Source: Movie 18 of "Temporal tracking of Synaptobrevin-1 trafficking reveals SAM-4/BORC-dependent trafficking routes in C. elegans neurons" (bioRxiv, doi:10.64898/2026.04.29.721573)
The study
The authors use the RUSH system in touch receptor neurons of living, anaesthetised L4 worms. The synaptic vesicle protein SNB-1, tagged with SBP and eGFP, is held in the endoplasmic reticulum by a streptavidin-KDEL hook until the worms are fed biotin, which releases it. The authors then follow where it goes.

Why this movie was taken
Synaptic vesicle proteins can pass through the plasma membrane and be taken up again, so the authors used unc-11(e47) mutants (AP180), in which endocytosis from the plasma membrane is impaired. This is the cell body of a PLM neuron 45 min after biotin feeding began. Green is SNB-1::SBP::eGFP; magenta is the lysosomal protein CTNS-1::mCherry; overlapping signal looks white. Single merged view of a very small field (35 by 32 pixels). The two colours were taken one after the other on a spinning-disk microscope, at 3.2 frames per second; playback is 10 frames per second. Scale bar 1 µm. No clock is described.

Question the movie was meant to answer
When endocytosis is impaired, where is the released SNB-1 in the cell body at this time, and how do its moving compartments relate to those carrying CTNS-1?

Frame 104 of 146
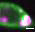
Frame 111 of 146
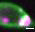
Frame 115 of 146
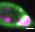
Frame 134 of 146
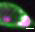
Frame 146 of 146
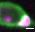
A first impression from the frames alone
A compartment carrying SNB-1 and CTNS-1 nearly leaves the cluster, then snaps back. A double-labelled body is drawn out along the rim and is almost separate at frame 117. By frame 121 it is back as a projection on the cluster, where it stays to the end; the notes time the recoil at about 0.2 µm within one 0.3 s interval. A return this fast, with a CTNS-1-containing bridge still present, suggests elastic recoil of a tubule or tether after a motor lets go, so this could be a failed fission or aborted export of a carrier with both vesicle and lysosomal proteins. The excursion and return are seen; the tether and motor are inferred. A fast motor-driven reversal would look similar.

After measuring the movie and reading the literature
A vesicle-lysosome body bulges out, then falls back
Once, in one worm neuron, a small body carrying a newly released synaptic vesicle protein and probably a lysosomal protein moved about half a micrometre out of a lysosome-like cluster and then went most of the way back, but the movie cannot show whether a stretched membrane or motor proteins brought it back.

The mechanism proposed by the first reader, elastic recoil of a tether after a motor lets go, cannot be tested in this movie. Its two kinetic supports are weak: the return is not unusually fast, and the connecting bridge is not demonstrable. What remains is one real event in one cell.

The event is clear. A bright body on the lower flank of the cluster moves about 0.5 µm along the rim from frame 114 to frame 118 and then returns by about 0.4 µm, ending as a projection. The rim spot and the cluster's outer edge stay still, and no frames are duplicated. An automatic search of the whole movie finds this excursion in 8 of 9 settings; its other hits are the arrival of a separate body at frame 12 and a one-frame flag at frame 40, probably a jolt.

The body probably carries both proteins. Colour is stored at half resolution, but simulated compression of a purely green body leaves too little red to explain what is seen. The same simulations, with nothing between body and cluster, leave as much red in the gap as observed, so a bridge is not shown.

The return slows down in green and luma: an exponential with a time constant near half a second beats constant speed. Simulated constant-speed returns almost never mimic this, but two-speed returns do in 17% of runs. Against this reading, the red channel hardly prefers an exponential. Whether the body returns faster than it left depends on the estimator: green says no, luma and red say yes. All values, 0.15-0.31 µm per frame, bracket the 0.29 µm per frame of another CTNS-1 body on the same rim. A motor reversal therefore fits as well as recoil, and a body that was never attached is also possible.

None of 4 other movies shows the same event. One unc-11 movie shows three abrupt losses of faint, mainly CTNS-1 protrusions in one cell; one of the four was only sampled. Wild-type Fig 1B shows a double-labelled compartment elongating and shortening. Nothing ties the event to the loss of AP180.

The paper does not mention the excursion in the text read or in Figs 1, 4 and S3. Lysosomal tubules that extend and retract under opposing motors are known; the nearest is PMC12459091, and recoil of tethered endosomes is known from PMC4674899. What is left is one example with a newly released vesicle protein in a living worm neuron: real, ordinary in kind, mechanism undecided.

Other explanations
1) Elastic recoil of an attached tubule or tether, about 25%. For: decelerating return in green and luma (tau about 0.4-0.6 s from position fits); in luma and red fits the first return step is the largest step. Against: red shows almost no preference for the exponential (dAIC 1.1-2.1); no bridge shown; speed not exceptional; one event.
2) A free body, out of or merely beside the cluster, that re-docked or slid behind it, about 20%. For: at thresholds G>=190 or luma>=180 the body is disconnected from the cluster at 117-118, and the gap fits no bridge. Against: the dip is shallow, at the resolution limit.
3) Two bodies swapping focus, about 5%. Against: one continuous track in green and luma.
4) Drift, jolt or codec artefact, under 5%. Against: landmarks steady, movement in luma.
Light-induced tethering, as in PMC4674899, could underlie a recoil; not testable.

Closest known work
Nearest: PMC12459091 (opened, passages; preprint PMC11188082, opened). Same: lysosomal tubules extend and retract under opposing motors. Differs: damaged lysosomes in cultured cells with LRRK2, no synaptic vesicle protein. 
PMC4574298 (opened, passages): lysosomal tubules extend and retract in living fly muscle; no SV cargo.
PMC4674899 (opened, passages): tethered axonal endosomes recoil when dynein detaches; the tether is light-induced and microtubule-based, not a parent organelle.
PMC11081264 (opened, passages): SV-lysosomes in the same C. elegans neurons, proposed sites of separation; the passages read report no such excursion.
PMC5412567 (not opened, abstract): failed endosomal tubule fission.
Left as new: only one example of such an excursion by a body with newly released SNB-1 and probable CTNS-1 in a living worm soma.

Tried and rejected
Drift or duplicated frames: rejected. Pure green body with colour bleed: rejected. Visible bridge: not needed to explain the gap. 'Return too fast for a motor': rejected, another body on the rim is as fast. My own earlier statement that the return is no faster than the outward movement: withdrawn, since luma and red fits say the opposite of green. Single constant-speed return: disfavoured in green and luma, not in red. Edge tracking at high thresholds fails when the body separates from the cluster. In Movie 17 a red threshold of 90 missed faint protrusions that kymographs and regional means show.

